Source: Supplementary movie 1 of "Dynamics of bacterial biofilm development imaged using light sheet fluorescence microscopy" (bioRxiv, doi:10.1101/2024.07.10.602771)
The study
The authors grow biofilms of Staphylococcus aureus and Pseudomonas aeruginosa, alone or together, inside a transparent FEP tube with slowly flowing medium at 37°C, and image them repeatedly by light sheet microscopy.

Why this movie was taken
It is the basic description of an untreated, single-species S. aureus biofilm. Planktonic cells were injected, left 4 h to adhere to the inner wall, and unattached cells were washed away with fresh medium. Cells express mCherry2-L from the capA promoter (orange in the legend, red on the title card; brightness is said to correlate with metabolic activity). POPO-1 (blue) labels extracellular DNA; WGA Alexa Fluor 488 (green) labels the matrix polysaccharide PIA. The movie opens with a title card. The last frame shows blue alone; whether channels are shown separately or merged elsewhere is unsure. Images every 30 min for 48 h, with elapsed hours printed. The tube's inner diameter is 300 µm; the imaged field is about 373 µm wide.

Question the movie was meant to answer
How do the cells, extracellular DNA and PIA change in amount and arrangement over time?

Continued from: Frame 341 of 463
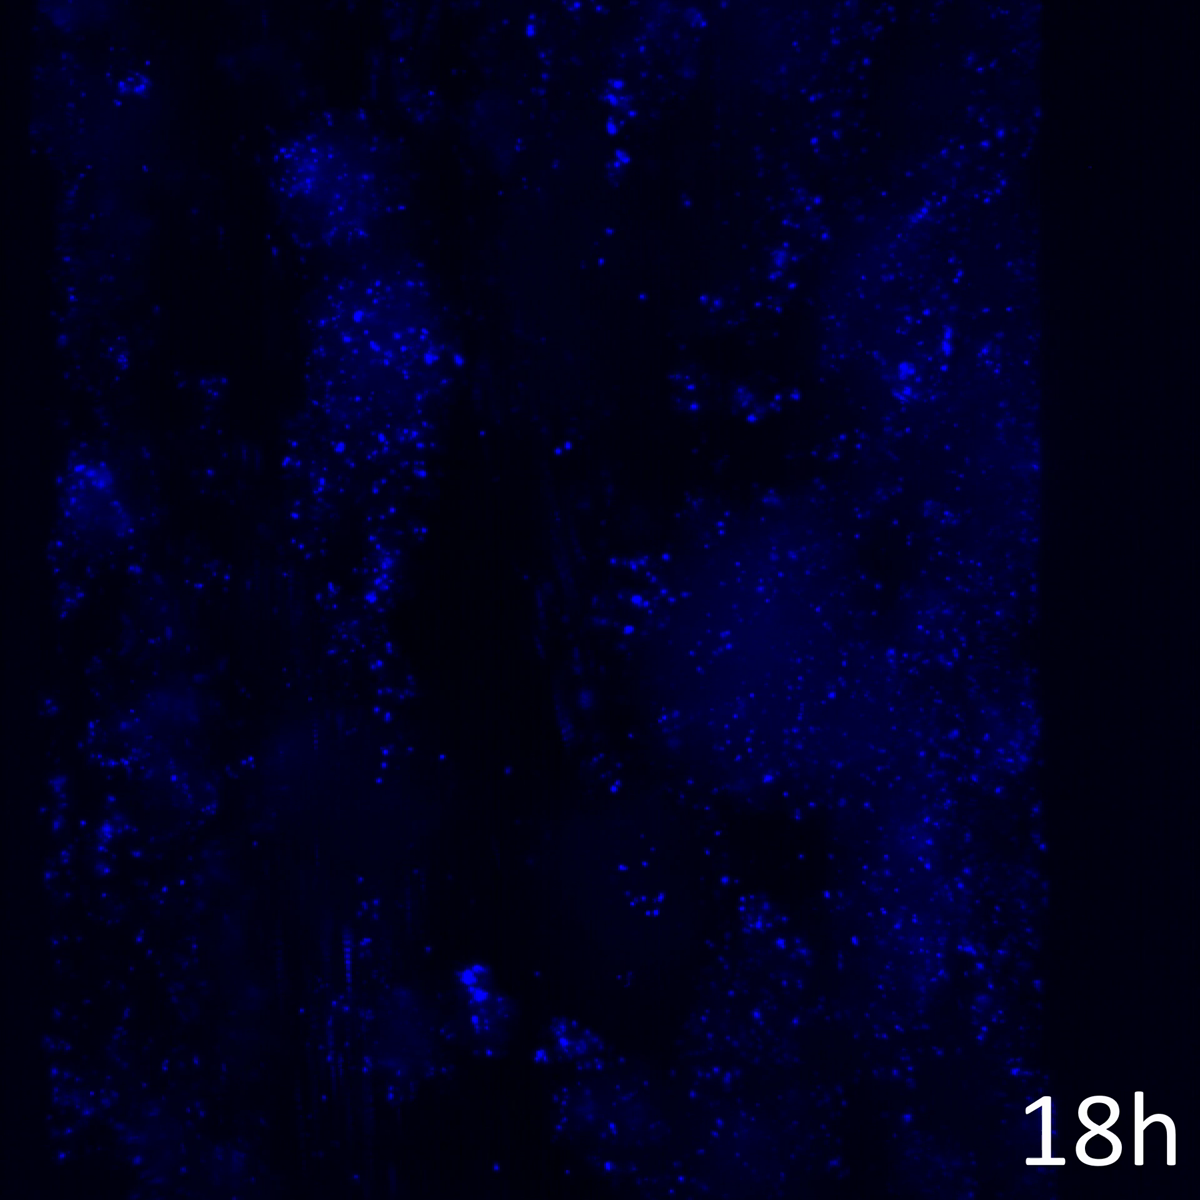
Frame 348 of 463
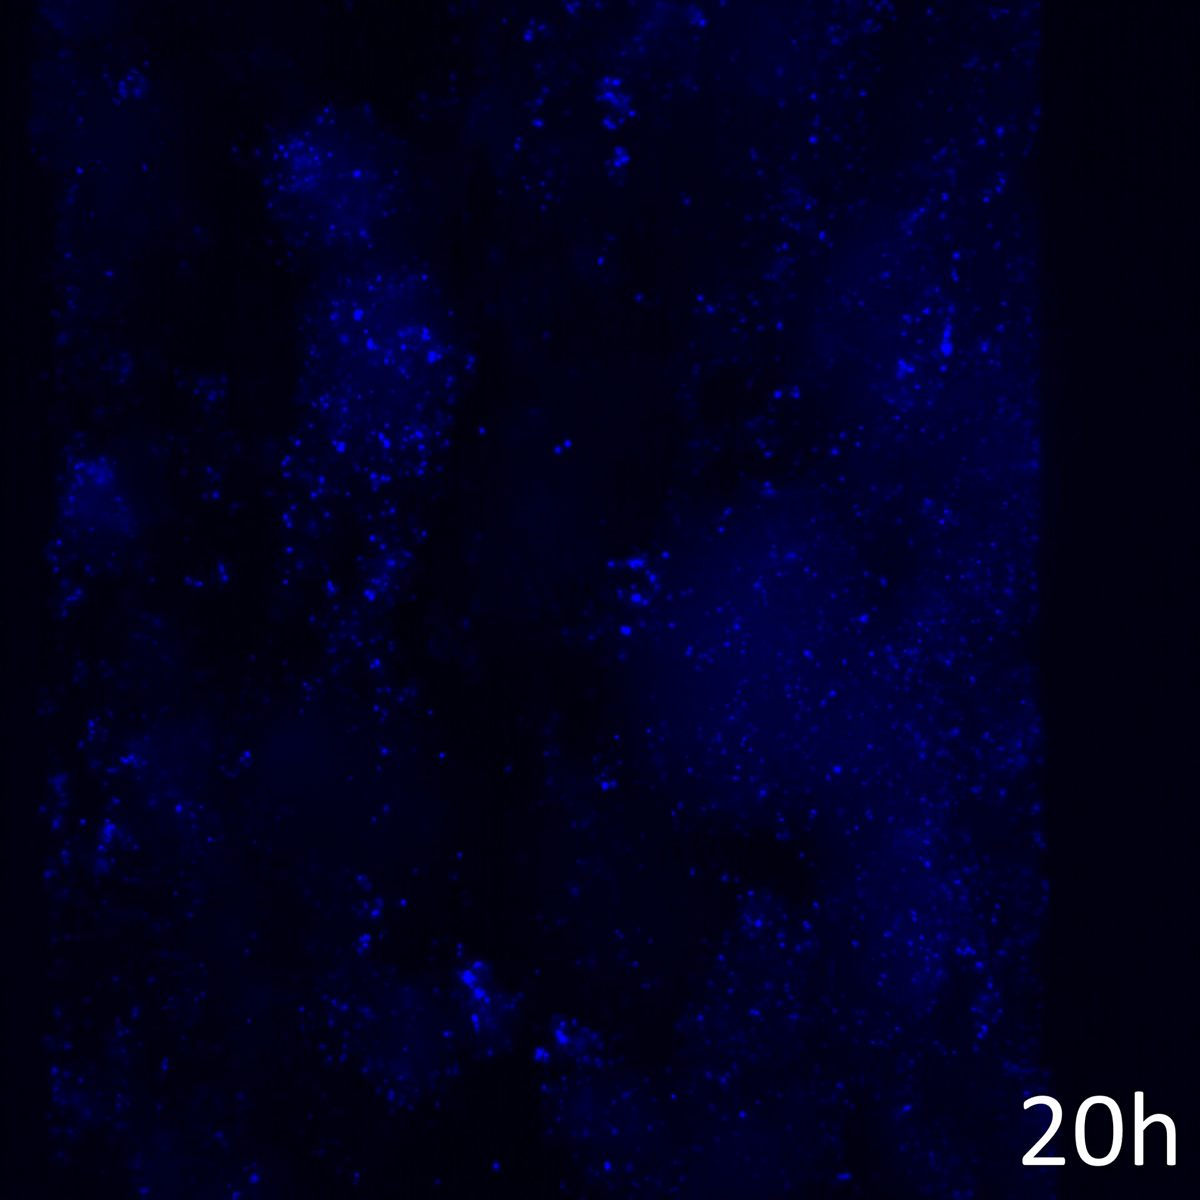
The biofilm holds its remaining DNA-rich sites in place while loose, DNA-bearing material clears or comes to rest. Most POPO-1 puncta in the fused-off towers, and even an isolated pair in the open channel, keep their positions from 18 to 20 h, so the structures bearing them resist the flow. The faint axial streaks persist into 19 h and are gone by 20 h, matching the fading WGA streaks seen in the merged record; that drifting material probably carried some DNA with its matrix.

Puncta thin modestly in the trail below the paired towers and in a small cluster across the channel, as slow nuclease digestion, local shedding or burial under new cells could each produce. No new DNA-rich sites appear in number, so lysis is not outpacing loss.

POPO-1 stays level while mCherry2-L climbs by more than a tenth every half hour over the same interval. That argues against a shared change of focus or light and favours reporter accumulation in intact cells, although channel-specific optical effects remain possible.

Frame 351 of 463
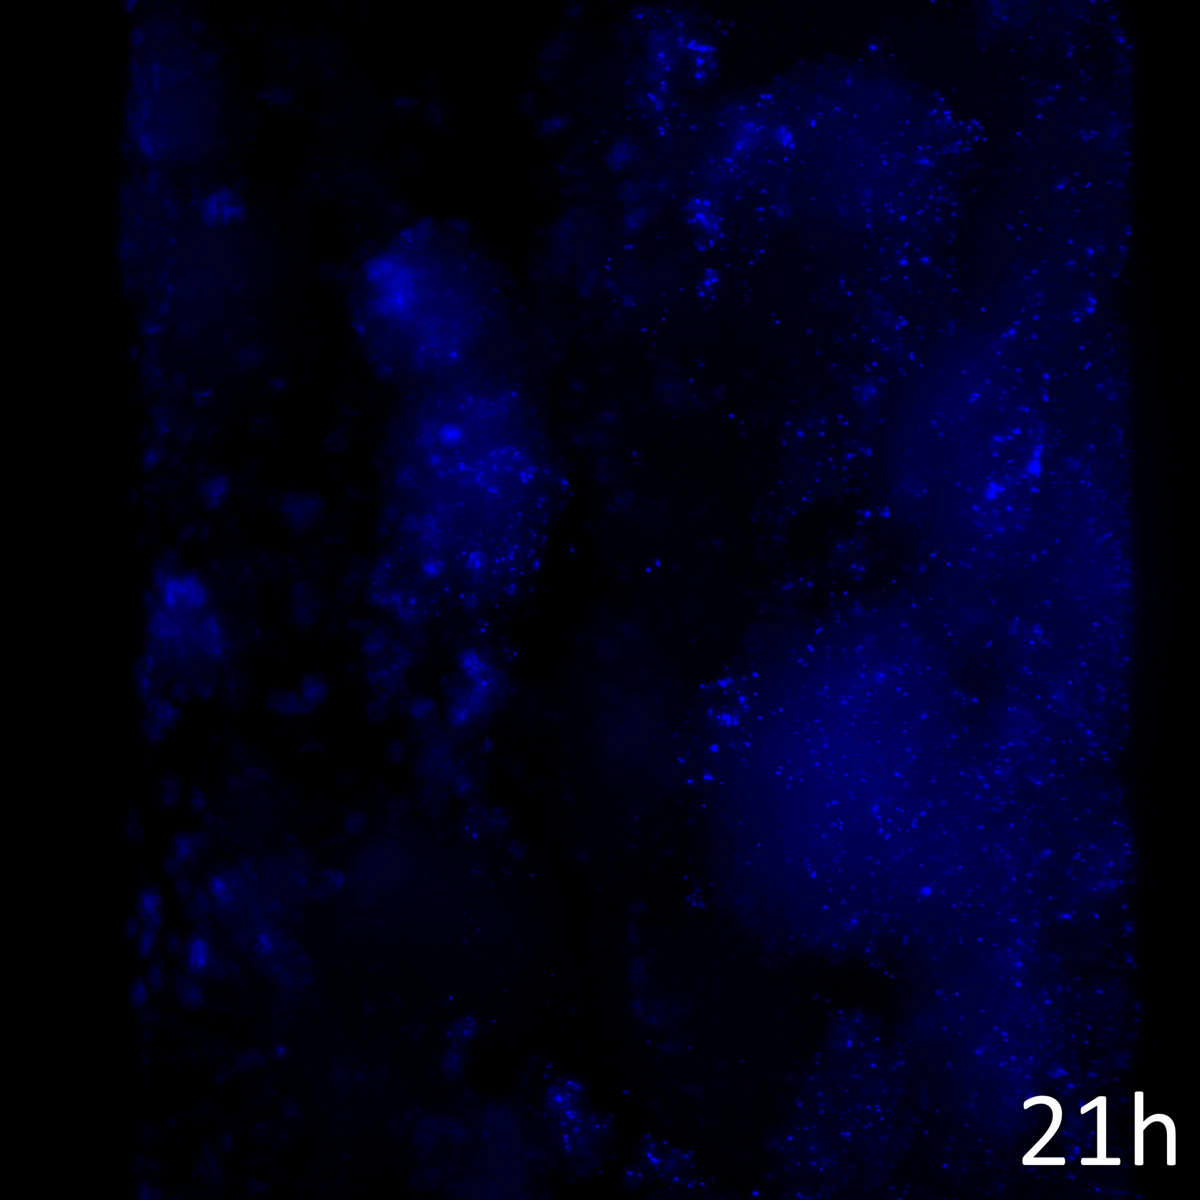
The biofilm keeps its DNA-rich sites anchored, and nothing here shows a real burst of lysis or loss of DNA. POPO-1 puncta stay unchanged at first. Then the whole field shifts and refocuses, but the landmarks move together: the paired towers, the isolated pair in the channel, and the clusters beside the large mass keep their relative positions. This probably reflects a move of the tube or stage rather than flow tearing at the biofilm, and some of the DNA-bearing mass near one end has simply come into view.

Haze brightens inside the towers and the large mass while the open channel stays dark. The dark level outside the tube drops at the same step, so imaging or display settings changed and the apparent gain cannot be read as released DNA; defocus would also merge puncta into haze, especially in the towers. That blur explains much of the apparent thinning in the trail below them, although slight shedding or nuclease digestion remains possible. The large mass is still compact, so its spreading seen in the merged record has not yet begun.

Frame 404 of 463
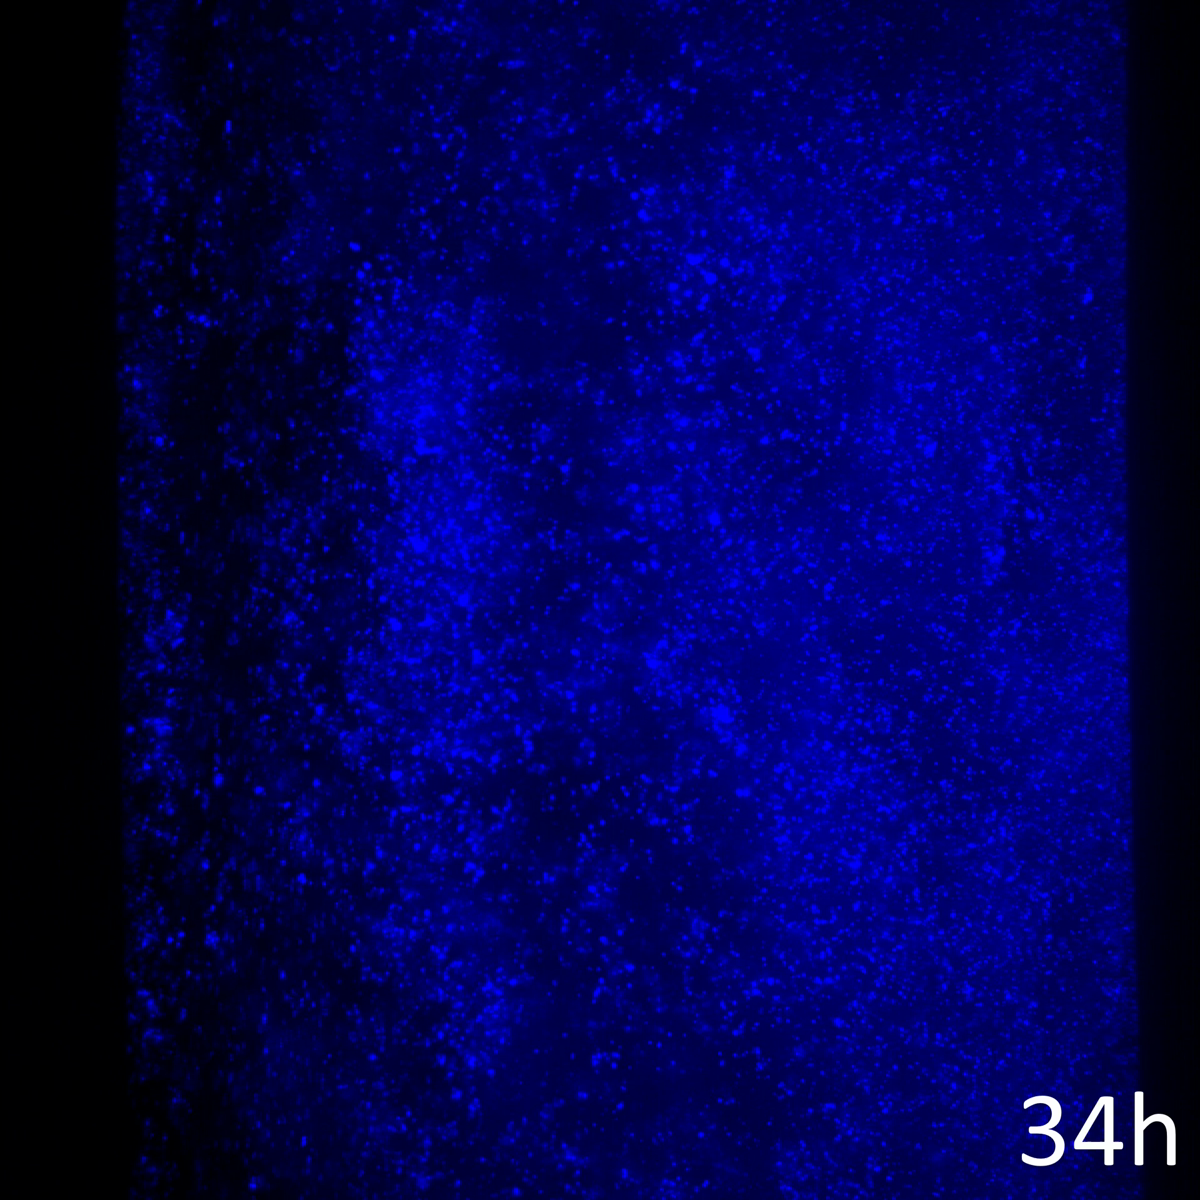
The biofilm switches from losing or merely holding DNA to accumulating it throughout a continuous layer, so lysis and retention now outpace nuclease digestion and washout. The rise is slow but steady: typical signal nearly doubles from 21 to 26 h and doubles again by 34 h. It continues across abrupt rearrangements near 22, 27 and 33 h. In the first, the large mass spreads and dims while the towers' haze sharpens into puncta, partly through refocusing. By 27 h POPO-1 puncta dot the former channel, and from 29 to 34 h puncta and haze rise together, most strongly in the towers and opposite biomass.

Several clusters and the tower footprints keep their places, so much of this gain probably arises in situ. Crowded cells may be starving or short of oxygen; in other work impaired respiration promotes autolysis (PMC5380435), and PIA could retain the released DNA. WGA bleed-through and out-of-focus light may add haze, but not easily the discrete new puncta. The sparser wall strip stays dark between puncta, perhaps because flow rinses it.

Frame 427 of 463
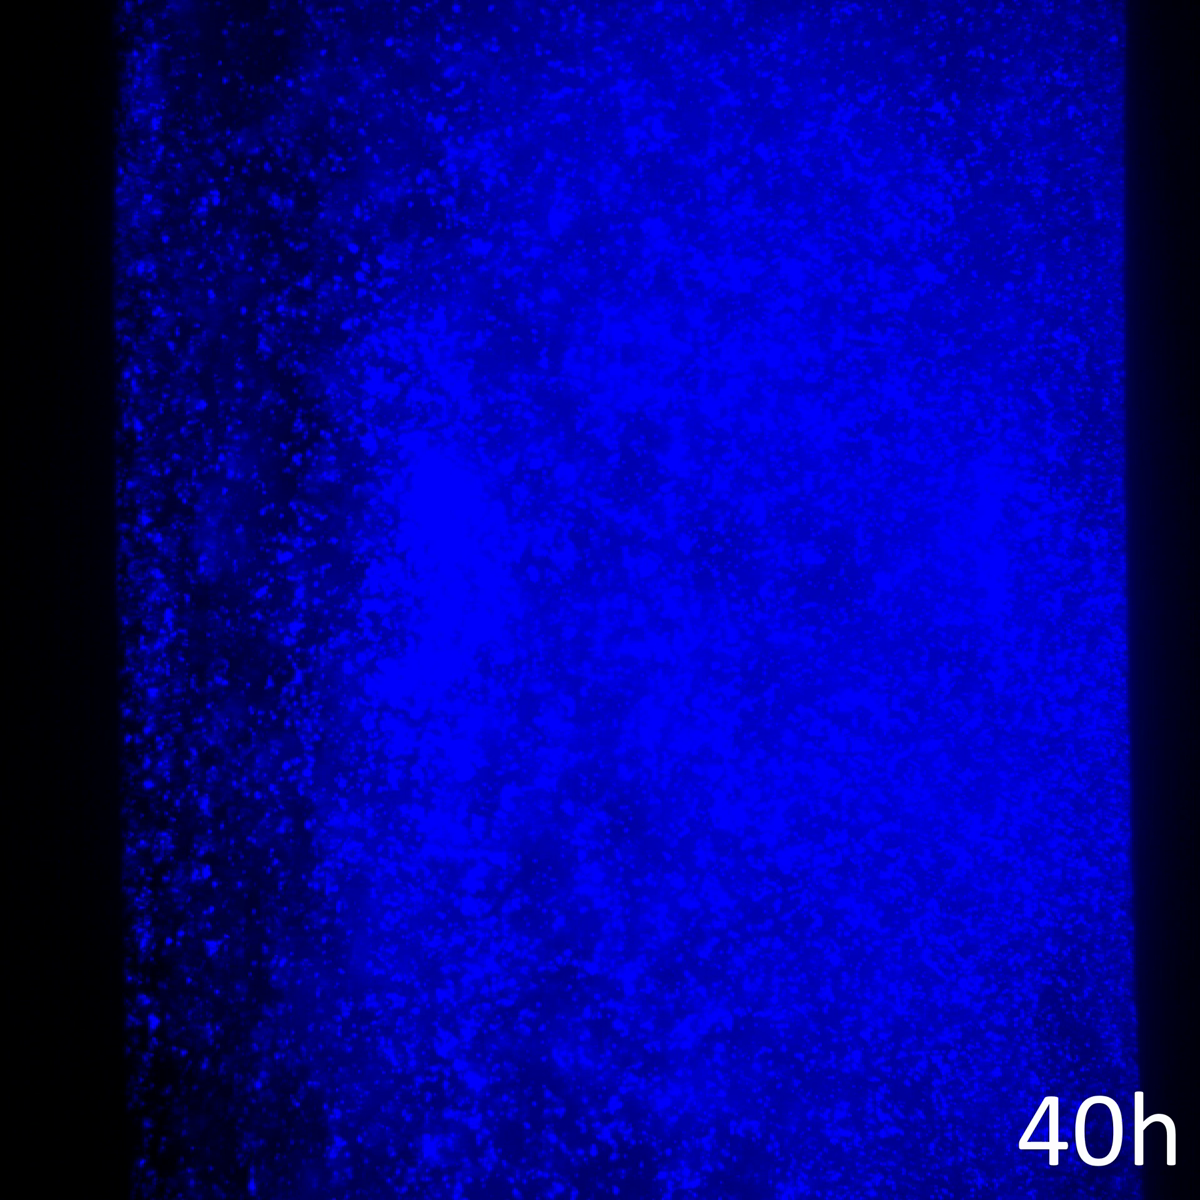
The biofilm keeps building up DNA at an increasing absolute rate, probably because lysis in its crowded bulk outpaces nuclease digestion and washout. POPO-1 rises through the whole interval, by roughly 4-9% per half hour, and nearly doubles from 34 to 40 h; the steepest part is near 37-38 h, alongside another abrupt rearrangement that may have displaced material. Haze closes the gaps between the fused towers and opposite biomass, and the towers' core saturates. Starvation, oxygen shortage or acid build-up may drive autolysis there; dense matrix would retain the DNA. Permeable cells and out-of-focus light probably add to the haze.

The strip beside one wall stays dark between puncta, although the merged record showed it rich in cells and WGA by 39 h. Bleed-through alone therefore cannot explain the rise. Cells there are probably mostly intact, with flow feeding them and rinsing soluble DNA away. The merged record showed this strip clearing by 43 h, so scarce DNA may leave it weakly bound, although its position beside the flow could be enough.

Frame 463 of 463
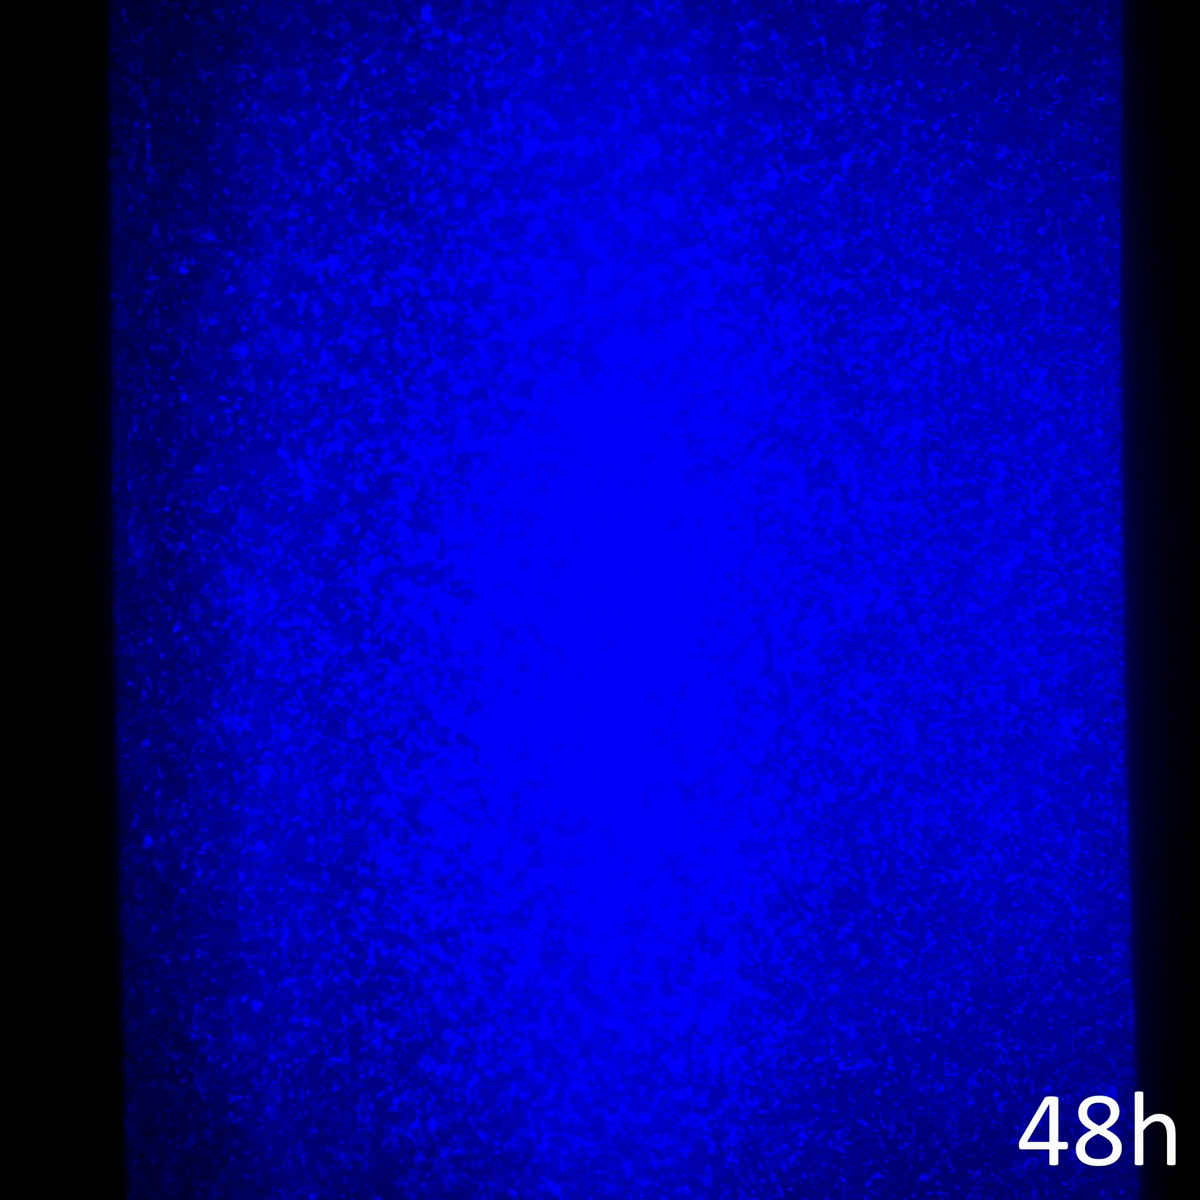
The biofilm's DNA build-up culminates, then partly reverses after the flow path closes. POPO-1 saturates the bulk by 43 h, fitting extensive lysis with DNA retained in matrix. The low-DNA strip opens in one step near 42 h and clears by 43 h, leaving DNA-positive foci on the wall that hold their places to 46 h. DNA may help anchor them.

The bulk's edge creeps toward these foci, narrowing the cleared zone from roughly 35 to 26 µm, and then the channel is gone in a single half-hour step. A swelling or sliding bulk is likely, though upstream biomass could have finished the closure; the dark level outside the tube resets here too, so a change in imaged depth may contribute. Right after closure POPO-1 is still saturated, so closure itself did not flush the DNA. It falls over the next steps to 48 h in a mass that is otherwise still, and puncta reappear. Nuclease, washout of soluble DNA or bleaching could each cause this.

The fall is real in signal but incomplete. The merged record puts closure at 44 h because it omits five images shown here, about 2.5 h of slow narrowing, and then runs a little past the end of this sequence; closure therefore belongs near 46-47 h.

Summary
*S. aureus* builds this biofilm by attaching, dividing in place and holding its daughters in matrix, while lysis, DNA loss and flow remodel the mass. Isolated cells and clumps at 1 h grow where they sit until about 6 h, when a third of the larger clusters vanish in one step. Survivors become towers that fuse along one wall near 11 h, partly by displacement. Abrupt rearrangements then recur about every 5-5.5 h (near 6, 11, 17, 21-22, 27, 33, 37-38, 41-43 and 46-47 h), too regular to be purely biological. mCherry2-L dims several-fold in persisting colonies from 4 to 13 h, then climbs smoothly, already before the 17 h break-up. DNA-rich puncta multiply from about 3 to 11 h, fall by more than half between 12 and 15 h while biomass persists, and rise again from about 21 h, fastest at 41-43 h, probably through lysis of crowded cells. A DNA-poor strip beside one wall opens near 41-42 h, clears by 43 h and is filled again in one step near 46-47 h. The merged clock says 44 h only because it omits five images. Cells and matrix fill the tube at the end.

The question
The movie answers partly. Cells and matrix spread from scattered foci (frame 41) to fused towers (99), a continuous layer (160) and a filled tube (229), with abrupt rearrangements (62, 83, 104, 123, 146, 203, 214). Extracellular DNA is clearest: the POPO-1-only record shows sparse foci (272), a rise and loss by 18 h (341), a second rise (404, 427) and a late, incomplete fall (463), though permeable cells also stain. PIA is weakest: WGA becomes widespread, but it also binds cell walls, jumps more than twofold in one step before 11 h, and is never shown alone. Changes of imaging settings (near 20-21 h and at the closure), saturation and single-field views prevent reliable amounts, and mCherry2-L mixes cell number with activity.

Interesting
1. Rearrangements keep a beat of about 5-5.5 h. Two other *S. aureus* movies of the paper show a similar beat, while the *P. aeruginosa* and coculture movies do not. A pump or medium cycle is likely; I am confident of the rhythm, unsure of its source. Log flow and pressure during imaging and repeat with steady perfusion.

2. DNA falls between 12 and 15 h while biomass remains. Another *S. aureus* biofilm also loses POPO-1 signal, after about 16 h and beginning before its treatment at 20 h. Nuclease may weaken the scaffold before the 17 h break-up, but not before the 11 h one. The loss is fairly certain; its cause is not. Compare a *nuc* mutant, a *nuc* reporter and added DNase, with an independent DNA stain.

3. The strip that later clears is rich in cells and WGA but poor in DNA. DNA may strengthen the bulk against shear, or flow may simply rinse the strip and keep its cells alive. I am confident of the pattern and unsure of the mechanism. Measure viability and oxygen there, add DNase before 41 h, and vary flow.

4. Between about 3 and 4 h, some young clusters gain DNA-rich puncta while neighbours stay faint. A subset of cells may lyse early and supply DNA, though captured debris is possible; I am moderately confident. Image every few minutes with a membrane-integrity dye, and compare *atl* mutants with wild type.

